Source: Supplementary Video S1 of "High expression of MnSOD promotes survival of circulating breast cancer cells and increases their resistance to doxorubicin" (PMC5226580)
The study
The authors put a fluorescent caspase sensor into human breast cancer cell lines and use it to follow apoptosis of single cells in a microfluidic circulation system, in zebrafish larvae and in mouse lung.

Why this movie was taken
It tests the sensor itself in cultured cells, with no flow system or animal. The cells are MCF7-C3, a stable line made from MCF7 breast cancer cells that carries sensor C3, a FRET pair of a cyan (CFP) and a yellow (YFP) fluorescent protein that reports caspase-3/-7 activity. They were given 3 minutes of UV irradiation. Single panel: CFP and YFP emission channels, both excited at 436 nm, are merged. Green means FRET is present (sensor intact); blue means FRET is reduced (sensor cut by caspase). Brightness also depends on how much sensor a cell holds. The clock at top left runs from 0000 to 23:59, read here as hours:minutes. Frame interval and scale are not stated.

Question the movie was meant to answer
Does the sensor signal change in individual cells after UV irradiation, and if so when and in which cells?

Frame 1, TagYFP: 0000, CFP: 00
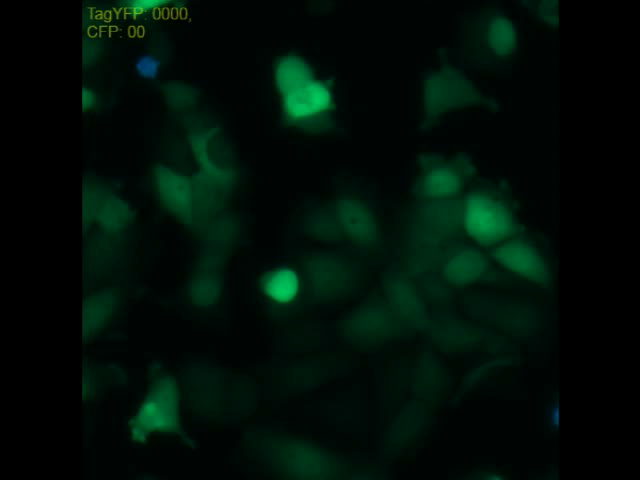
These are MCF7 breast cancer cells, each carrying a FRET sensor in which CFP and YFP are joined by a linker that caspase-3/-7 can cut. While the linker is whole, excited CFP passes its energy to YFP; cutting it separates the pair and emission shifts back to CFP. UV damages DNA, and in other work this leads through p53 and BCL-2-family proteins to mitochondrial cytochrome c release, caspase-9 and then the executioner caspases. Because MCF7 cells are known to lack functional caspase-3, caspase-7 probably does most of the cutting here. The movie asks when each irradiated cell crosses that threshold.

At the start, nearly all cells still hold intact sensor, since FRET emission dominates in dim and bright cells alike; the brightness spread mostly reflects how much sensor each contains, plus cell thickness. Many remain spread and attached, some with tapered processes. The sensor appears to fill cytoplasm and nucleus, with a small dark spot in one cell that is probably a nucleolus. A compact, bright cell and a few with knobbly margins keep FRET, so shape alone does not show caspase activity. One small, shrunken body and another at the field's edge already lack FRET, probably cells that died earlier, and are not evidence of a UV response.

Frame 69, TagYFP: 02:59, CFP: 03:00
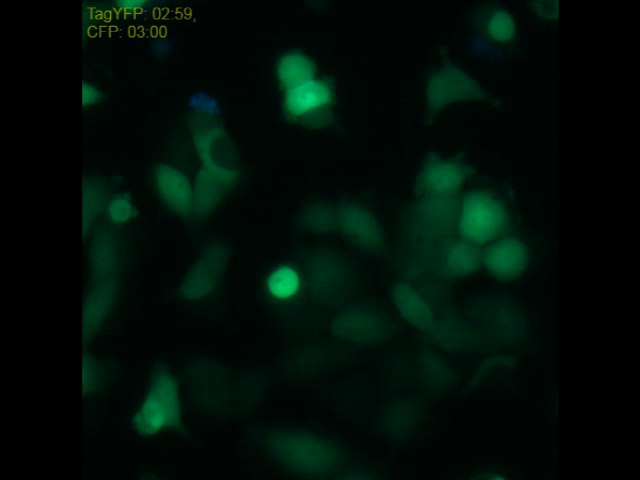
Executioner caspase has now switched on in at least two cells, within about two hours of irradiation. The first is a dim, spread cell behind the bright upper-right one: most of it kept FRET to 01:10, began to shift at 01:20 and was FRET-poor by 01:30, in the place where the spread cell had been, so debris is an unlikely explanation. The second, in the left-hand cluster, contracted into a rounder body by 01:50 with FRET intact, was mixed at 02:00, FRET-poor by 02:20 and a blebbed, lobed remnant by 02:30. The older FRET-negative body was still separate beside it then, so the signal is not that body drifting over. Each switch took only 10-30 minutes after more than an hour of quiet, which fits a slow, variable lead-up followed by rapid caspase activation, probably after mitochondrial permeabilization.

A dim cell in the chain below that cluster shifted only slightly from 02:00 to 02:30 and was gone by 02:50. It may have begun cleavage and then detached or burst; its fate is unknown.

Most neighbours keep intact sensor. A tapered cell in the right-hand cluster has rounded up, and a cell near the left edge has shrunk into a small ball with knobbly margins, both still with FRET. Their retraction may reflect UV stress, but shape change alone does not show that they are committed to apoptosis.

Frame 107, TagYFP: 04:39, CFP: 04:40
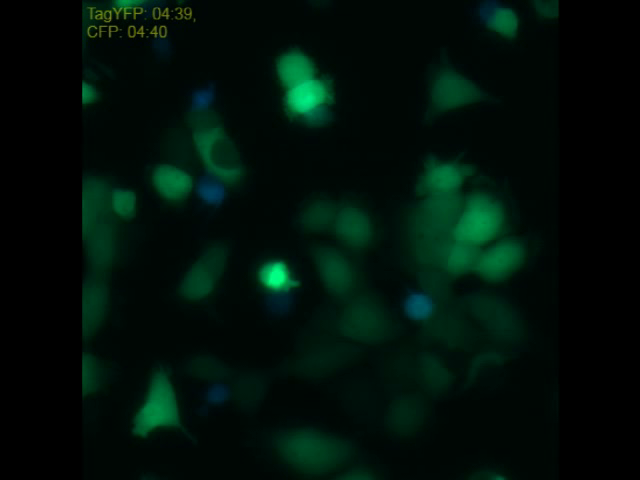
Caspase activation is now spreading cell by cell, without a visible wave from one dying cell to its neighbours. In the left-hand cluster, the dim tapered cell still had FRET at 03:30, lost it by 03:50 while spread, and only then condensed into a ball. Here sensor cleavage preceded most of the shrinkage, the reverse of the cell that switched earlier in that cluster. Effector caspases probably cut cytoskeletal and adhesion proteins in the same period, letting the cell contract and detach.

A second dim region behind the bright upper-right cell, FRET-positive until 03:20, lost FRET by 03:40 and drew together, probably a neighbour of the first cell to die there. The spindle cell below the right-hand cluster passed through a mixed signal around 04:00 and was a FRET-poor sphere by 04:30. A dim cell near the lower left also switched by 03:50, and the cell beneath the bright upper pair is starting to.

The brightest round cell blebbed vigorously from about 03:40 yet keeps FRET. Its blebbing may be caspase-independent, or its large sensor pool may hide early cleavage. The faint FRET-negative patch beside it appeared at 03:30 and rounded into a body by 04:40; it may be a very dim neighbour that died, but no clear cell preceded it. Most other cells remain intact despite equal irradiation.

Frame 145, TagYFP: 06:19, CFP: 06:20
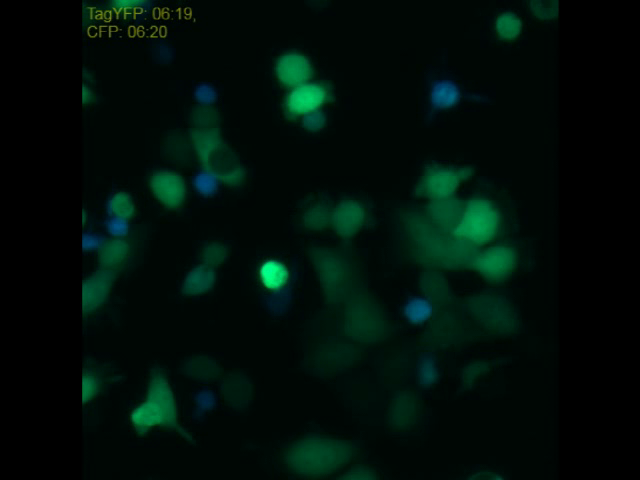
Caspase activation continues to break out in scattered, unsynchronised cells, and the isolated triangular cell at upper right gives the clearest sequence. It kept FRET and its spread shape until 05:40, showed a mixed signal at 06:00 while still largely triangular, and was a FRET-poor ball trailing thin processes by 06:20. Those processes are probably retraction fibres, left where adhesions held as the body contracted. Again, cleavage began before most of the collapse.

At the left edge, one spread cell lost FRET by 05:10 and rounded up by 05:30; another followed by about 05:40. The small round cell touching them stays FRET-positive. A dim cell below the right-hand cluster also switched by 06:00.

Not every response is so quick: the lower of two adjoining left-centre cells and the cell under the bright upper pair stay intermediate, suggesting partial cleavage, although overlapping light could contribute in the latter. The brightest cell has become smoother and keeps FRET, so its blebbing has not led to detectable cleavage. The FRET-negative body at the top right is gone, probably drifted off.

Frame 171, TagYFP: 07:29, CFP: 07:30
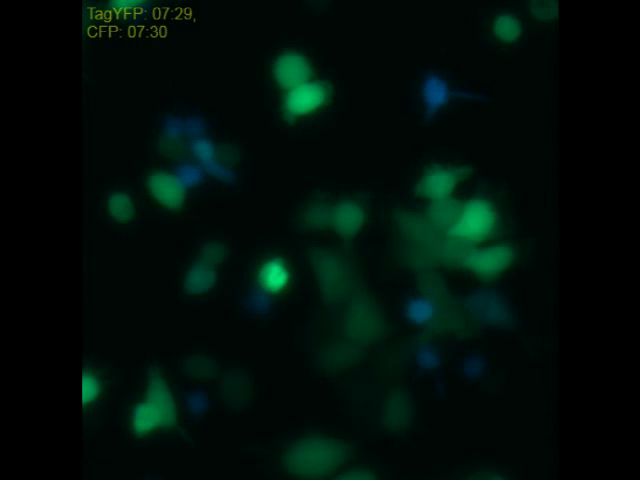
Dying cells are now losing their hold on the dish as well as their sensor. At the left edge, the two remaining spread cells began losing FRET by 06:30, and by 06:40 they and their FRET-negative neighbours had vanished together. They probably peeled off as a linked patch, leaving only the small FRET-positive cell, which stayed rounded. The intermediate cell under the bright upper pair also left by 06:30, so its fate is unknown.

In the left-hand cluster, the arched cell kept FRET until 06:50, was mixed from 07:00 and had shrunk to a spindle by 07:20; a small dim cell above it switched alongside. The dim cell it wrapped keeps FRET, so contact alone does not trigger death. Such clustered timing may reflect shared lineage: sister cells had similar fates in cisplatin-treated colon cancer cells (PMC6299096).

Below the right-hand cluster, one cell switched by 06:50 and balled up; another lost FRET while still spread. The lower left-centre cell, which had full FRET until 05:00, has held a steady intermediate signal for nearly two hours, about a third of the way to that of a dead cell. A low baseline cannot explain this. Partial cleavage that then stalled would, as would acid quenching of YFP without cleavage.

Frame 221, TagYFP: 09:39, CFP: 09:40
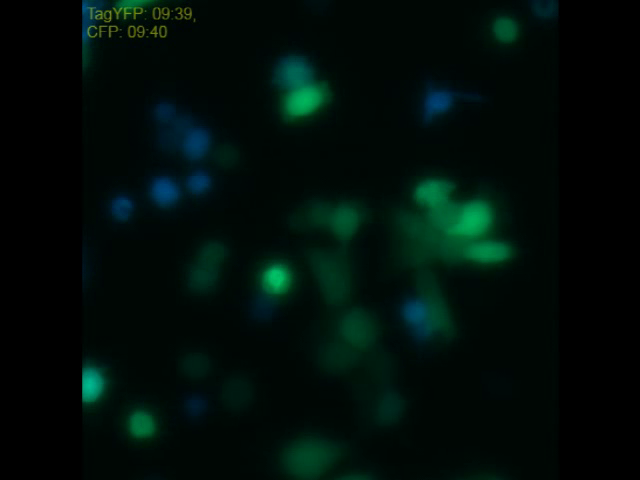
Caspase activation now reaches cells that had been rounded for hours, showing that rounding and cleavage can be far apart. The small left-edge ball, which shrank by about 03:00, kept FRET until 08:10, was mixed at 08:40 and FRET-poor by 09:20; it now looks fragmented. Its larger oval neighbour switched between 07:50 and 08:40, rounding as it did so. The dim cell on the outer side of the arched cell's remains lost FRET between 07:40 and 08:40, but the one the arched cell had wrapped still keeps most of its FRET.

At lower left, a tapered cell was mixed from 09:00, shrunken at 09:20 and gone by 09:40, probably detached; its partner remains, rounded and FRET-positive. The upper cell of the bright pair turned mixed only after 09:20.

Two cells show a partial loss of FRET that does not progress. The bright cell at the left edge shifted between 07:40 and 08:20 and has stayed about a third of the way since. The lower left-centre cell held a similar level for four hours, then lost a third of its brightness in the ten minutes to 09:40 without becoming FRET-poor, so it is probably detaching or leaking sensor. Caspase may have been restrained after limited cleavage, for example by XIAP; in other work, low-level caspase activity can be sublethal (PMC7493894). Much of the right-hand cluster remains FRET-positive.

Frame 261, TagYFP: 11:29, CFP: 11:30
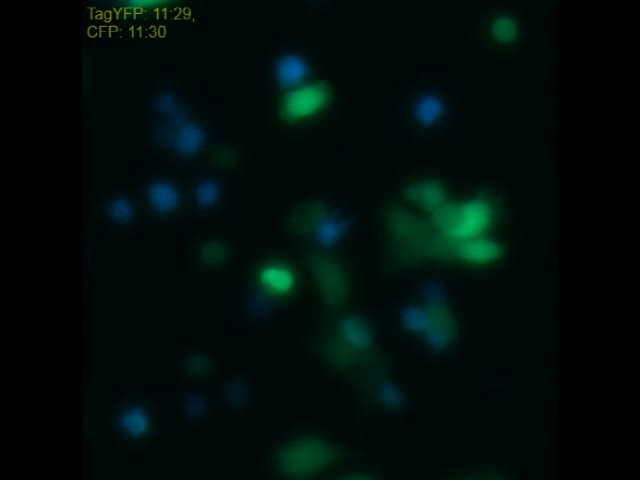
Caspase activation keeps recruiting isolated cells, while other cells stop partway. The uppermost cell of the right-hand cluster kept full FRET until about 09:40, then lost part of it as it drew into a compact ball by 10:20. It held that intermediate level to 11:10 while the neighbours stayed unchanged, and by 11:30 it was dimmer and flatter. Because cleavage cannot be undone, its more FRET-dominated look at 11:30 is not recovery; the ball has probably left or leaked sensor over a dim cell or remnant.

The lower-left partner, already rounded, kept FRET until about 11:00, was mixed at 11:10 and FRET-poor and knobbly by 11:30. Of the two dim cells near it, one switched between 10:10 and 11:00, and the other shifted about halfway by 11:20. The central cell above the elongated one kept FRET until 10:20, was mixed at 10:40 and by 11:00 was FRET-poor and shrunken with fine processes, probably retraction fibres. The upper cell of the bright pair finished switching by about 10:20.

Two cells in the lower central chain are shifting more gradually. The partly shifted left-edge cell held a flat signal for two hours and vanished by 10:40, so its cleavage had stalled rather than slowed. The lower left-centre cell disappeared at 09:50, leaving its FRET-positive upper neighbour. The brightest cell still changes outline but keeps FRET, so its blebbing is probably caspase-independent.

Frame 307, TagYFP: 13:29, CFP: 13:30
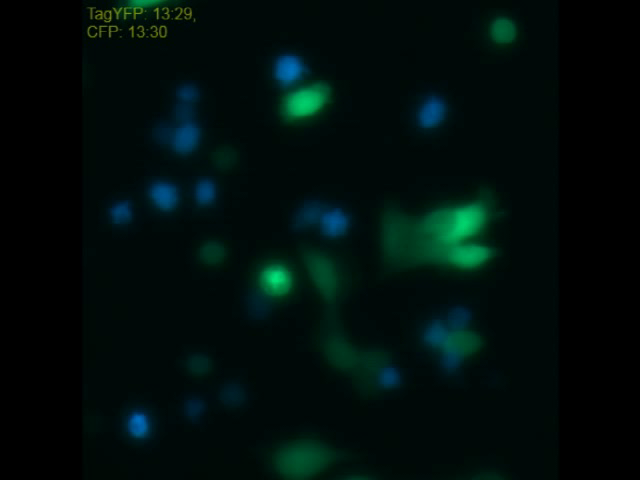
Executioner caspase activation still spreads through the loosely attached cells, while most of the right-hand cluster remains intact. The dim central cell beside the shrunken one kept FRET until 12:10, was mixed at 12:30 and was largely FRET-poor by 13:10. Its already dead neighbour drew in its fine processes over the same period, consistent with retraction fibres.

In the lower central chain, the smaller mixed cell completed its switch by about 12:30. The larger lost more FRET by 12:50 and was gone by 13:00, probably detached, exposing a spread FRET-positive cell. Overlapping light therefore probably contributed to the slow, mixed transition I described earlier.

The uppermost cell of the right-hand cluster, which had lost only part of its FRET, faded about fourfold by 11:40 and was gone by 12:30 without becoming FRET-poor. A faint remnant thinned in place for some 40 minutes, which suits sensor leaking through a ruptured membrane or a cell lifting away. In other work, cells can release a soluble caspase sensor abruptly by necrosis, without the FRET change (PMC5253725). This cell probably died or detached, but complete caspase cleavage is not shown.

Below that cluster, an intact cell shifts position together with the FRET-poor bodies around it, which probably adhere to it. It remains uncleaved despite this contact.

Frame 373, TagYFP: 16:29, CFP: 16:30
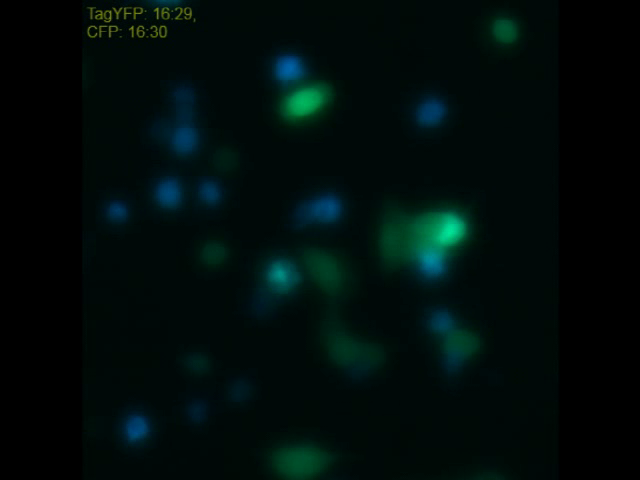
Executioner caspase has now reached some of the brightest and longest-surviving cells. In the right-hand cluster, the lower tapered cell retracted into a ball by 14:00 but kept FRET until 15:30, turned mixed at 16:00 and was FRET-poor by 16:30. Its upper neighbour stayed tapered until 16:00, then contracted into a compact ball with a slightly mixed signal, so shrinkage and early cleavage fall in the same half hour. The brightening probably reflects sensor packed into a thicker cell.

The brightest round cell kept FRET to 16:00 and was mixed and dimmer by 16:30, over twelve hours after its vigorous blebbing began. That blebbing was therefore not accompanied by bulk sensor cleavage, but the cell was delayed rather than resistant, and its large sensor pool did not prevent a visible switch. The cell at the top edge lost FRET between 14:00 and 14:30.

The FRET-poor body beside the lower central chain slid against it, so the chain's mixed margin is probably overlap. Several dim cells remain intact.

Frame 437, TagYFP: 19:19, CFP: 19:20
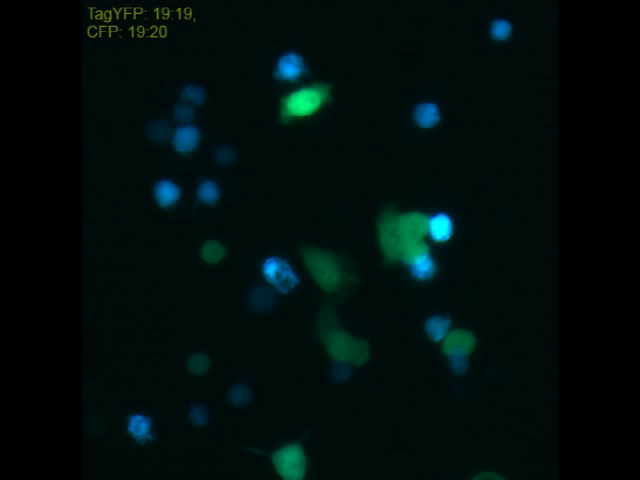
Executioner caspase activation is finishing in cells already in transition while still recruiting new ones, more than 19 hours after UV. The compact upper cell of the right-hand cluster and the formerly brightest round cell, both mixed at 16:30, were FRET-poor by 17:00, so a large sensor pool did not prevent rapid switching. The latter had become lobed by 17:00, and its patchy interior and dark gaps now suggest late apoptotic breakdown.

The dim round cell at left, the one the arched cell had once wrapped, lost FRET by about 17:20, ten hours after that cell; neither contact nor any shared origin synchronised them. The isolated ball at top right was mixed at 18:20, FRET-poor by 18:40 and is now smaller. The bottom cell contracted by 17:00 and lost part of its FRET between 16:30 and 18:00. It has since stayed about a quarter of the way to the dead-cell signal, with fine processes; it stands alone, so overlap does not explain this stalled state.

Sharper focus resolves a separate FRET-poor body beneath the lower chain, supporting overlap there. It also restores full FRET to the intact lower-right cell, which had looked mixed while light from its dead neighbours blurred into it. Many dead bodies still retain fluorescence hours after cleavage, so their membranes probably have not fully ruptured. The central FRET-poor pair and the left-edge body disappeared, probably by detaching. Several spread and round cells remain intact.

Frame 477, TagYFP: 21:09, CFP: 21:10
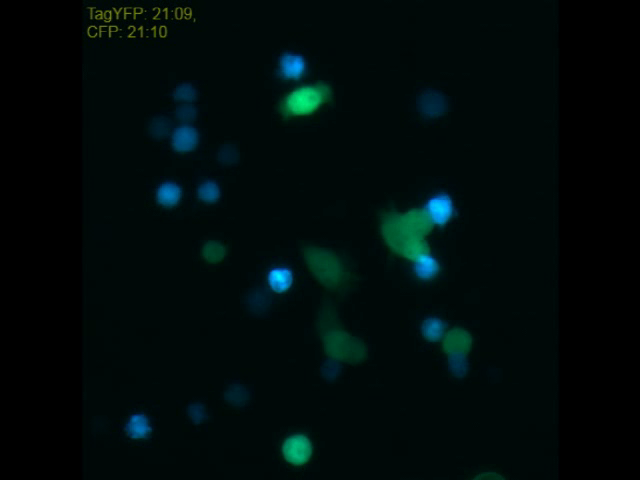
Caspase recruitment has slowed: no cell clearly crosses from intact to cleaved sensor here, and most of the change is in bodies already dead or partly cleaved. Two isolated FRET-poor balls at upper right swelled and dimmed in turn. The topmost dimmed by about half as its area grew by about 60% by 20:10, and it vanished by 20:20; the other halved its total signal between 21:00 and 21:10. Their outlines stayed crisp while they faded, which argues against lifting out of focus and favours leakage through a ruptured membrane. Secondary necrosis is expected where no phagocytes clear apoptotic cells (PMC13631255), and other work has seen dying cells suddenly release a cleaved caspase sensor (PMC5253725).

The formerly brightest cell drew its patchy, gapped outline into a compact ball by 19:50 and kept shrinking, so it is condensing rather than scattering into fragments. The dead bodies on the right-hand cluster change outline and position against still-intact neighbours, which stay FRET-positive despite prolonged contact.

The bottom cell withdrew its processes by about 20:30 and was a smooth sphere by 20:50, its partial FRET loss unchanged. A dim lower-left cell, halfway to the dead-cell signal since about 11:30, vanished between 20:30 and 20:40 without completing cleavage; it detached or burst.

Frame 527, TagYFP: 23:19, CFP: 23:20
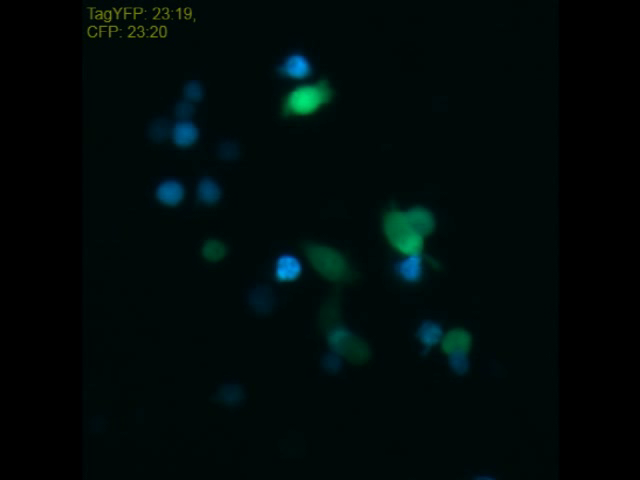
Executioner caspase activation resumes about 22 hours after UV, so the lull I described was only a pause. The cell at the lower right edge kept FRET to 21:40, was mixed at 22:00 and had lost it by 22:20. The rounded upper cell of the right-hand cluster stayed FRET-positive until 23:00 and is mixed at 23:20. It was already round, and the dead body touching it had left by 21:20, so overlap with that body cannot explain the change.

In the lower central chain, a compact region turned mixed at 23:00 and more FRET-poor by 23:20. The dead body beneath is still separate, so this is probably a second chain cell being cleaved and condensing.

The bottom sphere held its partial FRET loss unchanged to 23:00. At 23:10 only a dim, larger, elongated remnant was there, and then nothing. It either lifted off or burst and leaked its sensor, so six hours of limited cleavage ended without a full caspase switch. The lower-left dead body became more lobed by 22:30 and was gone by 23:00; a dead body beside the lower-right intact cell extends a small bleb. The bright upper cell and several others still hold intact sensor.

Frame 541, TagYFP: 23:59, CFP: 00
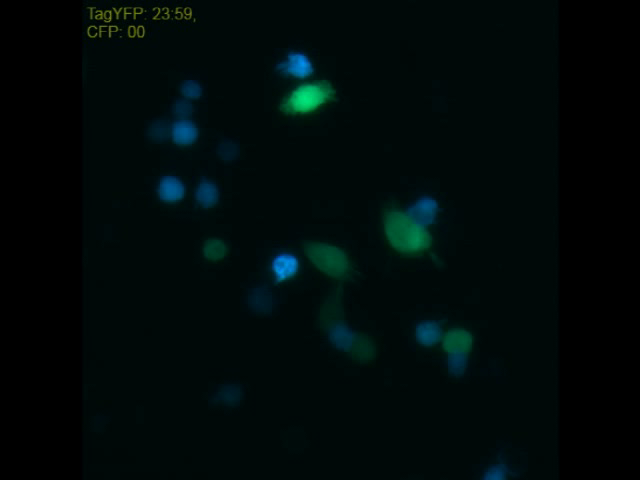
Executioner caspase completes its work in the last cell caught mid-switch: the upper cell of the right-hand cluster, mixed at 23:20, was largely FRET-poor by 23:40 and is now smaller and lobed. It had rounded first, so here cleavage preceded the final shrinkage but not the rounding. In the lower central chain, the compact region lost its remaining FRET by about 23:50. The separate dead body stayed visible to 23:40 while this progressed, supporting cleavage in a distinct chain cell, with FRET-positive cells on either side.

That dead body had disappeared by 23:50, as had the one that slid onto the right-hand cluster's intact cell, probably by detaching. The dead body at lower right withdrew its bleb and kept changing outline, so bodies remain deformable after cleavage.

About seven cells still hold intact sensor, including the bright upper one. After equal UV, individual cells therefore switched anywhere from about 1.5 to 24 hours, usually within 10-60 minutes, while a few stopped partway and later vanished; the fates of cells that left and the survivors' eventual response remain unknown.

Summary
MCF7-C3 cells carry a CFP-YFP sensor whose linker caspase-3/-7 can cut. Intact sensor passes CFP's energy to YFP, and cleavage ends that transfer. MCF7 cells are known to lack functional caspase-3 (PMC3685568), so caspase-7 probably does most of the cutting, downstream of UV damage and mitochondrial permeabilization, neither of which is seen here.

At 0000 nearly all cells held intact sensor, except for two small bodies that had probably died earlier. A dim spread cell at upper right lost FRET first, by 01:30, and a cell in the left-hand cluster by 02:20. From 03:30 cells switched one by one, with no visible wave. The triangular cell at upper right began losing FRET at 06:00 and was a FRET-poor ball by 06:20. Many cells had switched by 11:30, while others vanished, some after only a partial loss of FRET. The brightest round cell and the upper right-hand cluster switched between 16:00 and 17:00. After a lull around 19:20-21:10, a few more followed from 22:00. At 23:59 about seven cells still held intact sensor, among many shrunken, FRET-poor bodies.

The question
Yes: the sensor changes in individual irradiated cells, from about 01:30 to nearly 24 hours, usually within 10-60 minutes. Dim and bright, isolated and clustered cells all switch. The frames at 0000, 06:20, 11:30, 19:20 and 23:59 show this progression. The bright upper cell keeps a nearly constant colour balance for all 24 hours, which argues against general bleaching or a drift in excitation, and contraction and fragmentation support apoptosis.

The movie answers when and in which cells clearly for those that stay in view, but only partly for the population, because cells that detached or burst have unknown fates. Blurred focus before 19:20 also makes some intact cells beside dead ones look mixed. Without unirradiated cells, a caspase inhibitor or an uncleavable sensor, it does not prove that UV caused each switch or that caspase did the cutting.

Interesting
First, the switch is not always all-or-none. The lower left-centre cell, the bright left-edge cell, the uppermost right-hand cluster cell, the bottom cell and a dim lower-left cell lost a quarter to a half of the full signal change, held it for one to nine hours, then vanished without finishing. Caspase may have been restrained, for example by XIAP; limited caspase activity can be sublethal in other work (PMC7493894). The plateaus are clear, but acid quenching of YFP could mimic them. An uncleavable CFP-YFP pair, an XIAP antagonist and a membrane-impermeant dye would help decide.

Second, shape and caspase activity are separable, and timing varies widely between equally irradiated neighbours. The triangular cell began cleavage before collapsing, the left-edge ball stayed round with FRET for about five hours, and the brightest cell blebbed some twelve hours before switching. I am confident of the order, less of the cause; ROCK and caspase inhibitors with an actin reporter would test it. Lineage tracking with p53 and cell-cycle reporters would address the timing.

Third, many dead bodies keep fluorescence for hours, while two at upper right swelled and faded after 19:20 with crisp outlines. This favours delayed membrane rupture, secondary necrosis, over defocus. I am moderately sure; a membrane-impermeant DNA dye would tell.

